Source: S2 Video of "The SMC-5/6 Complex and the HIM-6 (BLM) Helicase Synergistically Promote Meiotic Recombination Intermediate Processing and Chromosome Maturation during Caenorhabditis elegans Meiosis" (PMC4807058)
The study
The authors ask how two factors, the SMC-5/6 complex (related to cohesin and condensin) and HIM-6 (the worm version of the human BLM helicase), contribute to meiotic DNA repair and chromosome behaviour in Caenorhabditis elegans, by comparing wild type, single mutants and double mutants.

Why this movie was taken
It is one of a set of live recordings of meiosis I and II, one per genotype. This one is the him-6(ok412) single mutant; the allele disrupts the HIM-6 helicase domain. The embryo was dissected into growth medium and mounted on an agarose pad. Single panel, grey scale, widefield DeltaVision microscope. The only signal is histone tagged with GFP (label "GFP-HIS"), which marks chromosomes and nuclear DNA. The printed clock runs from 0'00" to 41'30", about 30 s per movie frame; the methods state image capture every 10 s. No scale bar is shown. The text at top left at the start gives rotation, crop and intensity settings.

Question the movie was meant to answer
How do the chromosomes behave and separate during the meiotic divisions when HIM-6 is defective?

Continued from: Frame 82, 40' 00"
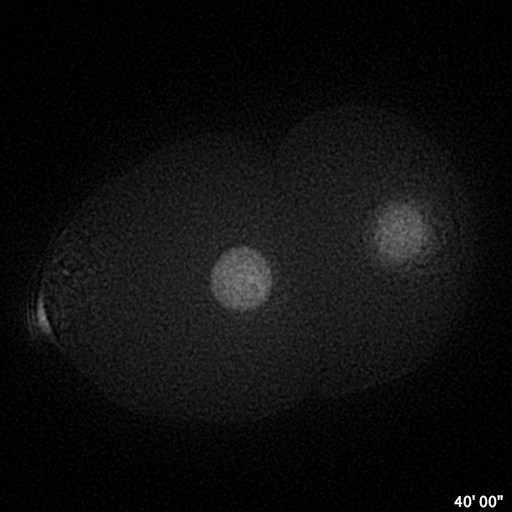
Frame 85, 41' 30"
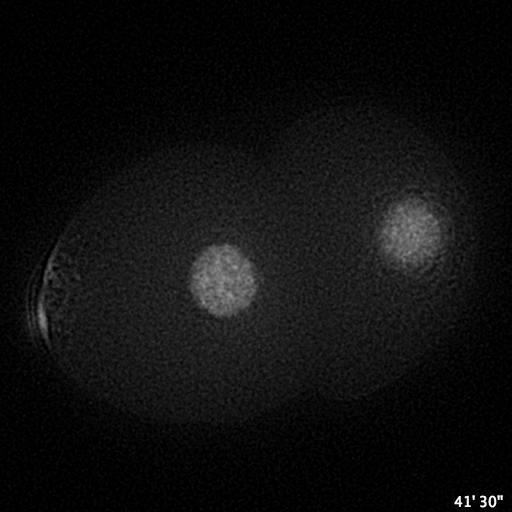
The embryo is settling into a two-cell arrangement, with both interphase nuclei still growing and moving apart, from about 35% to 41% of the egg's length. The anterior nucleus made more of this movement, heading into the future AB territory, probably centred by unlabelled astral microtubules. It widened by about a tenth, and the posterior nucleus by slightly less, though its soft edge makes that less certain. GFP-histone brightened in both, so histone import probably continues, perhaps with DNA replication. Neither shows distinct condensing threads.

The flattened side of the furrow is indented again by 41'30", which makes the regression considered earlier less likely. The anterior pole rounds further outward, and the polar-body chromatin signal is drawn into a thin arc along it, probably pressed against the eggshell.

This *him-6* embryo thus ends with one nucleus in each daughter territory and no visible bridge or micronucleus. Its meiosis showed no gross separation failure, but fine DNA links and aneuploidy remain untested.

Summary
The *him-6* egg completed both meiotic divisions and its first mitosis. Cohesion holds homologs, then sisters, together. Its stepwise removal, probably by separase, lets unlabelled spindle microtubules part them. GFP-histone marked one condensed cluster near the anterior cortex at 0'00", which opened from about 1'30" into two sets by 5'00". The retained set realigned by 9'00", split again by 12'30", and gave a second set to the cortex by 16'00". The sets left at the cortex probably entered polar bodies.

The retained set formed one pronucleus by 18'30", while sperm DNA decondensed posteriorly. A pseudocleavage furrow formed from 19'30" and regressed by 28'00". Both genomes condensed from 26'00", probably as CDK activity rose, and the pronuclei met at 28'00" as the cell began to round up. Migration, centring and rotation fit dynein pulling on astral microtubules; rotation was still about 25° short at 30'30".

Histone haze left the pronuclei and brightened the cytoplasm at 31'00", indicating envelope breakdown. The chromosomes formed a plate square to the long axis by 33'00" and separated from 33'30". A furrow appeared by 35'00", nuclei re-formed by 37'00", and two daughter territories each held one nucleus at 41'30".

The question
The movie answers this partly. In this one *him-6* egg, chromosomes parted into distinct sets in anaphase I (1'30" to 5'00") and anaphase II (12'30" to 16'00"), with no lasting bridge, laggard or fragment visible. A weak link at 13'00" had gone by 13'30", and the wild-type egg shows a similar one early in anaphase II. The *smc-5; him-6* double-mutant egg, by contrast, keeps chromatin bridges between well-separated sets for minutes. Loss of normal HIM-6 alone therefore did not grossly block either division here. The single maternal pronucleus (18'30" to 21'30") and the later mitosis agree, but only indirectly.

Univalents and unequal segregation remain untested, because chromosomes overlap at 0'00" and could not be reliably counted in the retained set at 7'00" to 10'30" or at 31'00". This matters because fixed *him-6(ok412)* oocytes do contain univalents and only about half the embryos hatch [PMC12541369]. Thin DNA links, or brief ones while the outer set was blurred at 3'00" to 4'00", could be missed. There is one movie per genotype, so more embryos are needed.

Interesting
1. The parental chromosomes stayed in two groups after the envelopes opened at 31'00", with a gap until 32'30" that closed about 30 s before anaphase. In other work, remnant membranes between the genomes break at about that time [PMC8956289]. I am confident of the gap, less of its cause. Imaging membrane and lamin markers with histone would test this.

2. The first mitotic plate opened as a V at 33'30" and was free by 34'00", whereas the wild-type plate opened as two nearly parallel rows. A tilted plate is likely; brief DNA links or uneven cohesin loss are possible. My confidence in a real delay is low, with one embryo each. Fast three-dimensional imaging with a spindle marker, plus staining for ultrafine bridges, in several *him-6* and wild-type embryos would distinguish these.

3. The first polar body's chromatin stayed condensed at 25'00" while both pronuclei were decondensed. It may lack a functional envelope or nuclear import, uncoupling it from the zygote's cycle. I am fairly sure of the difference, less of the cause. Nuclear-pore and import reporters would test this.

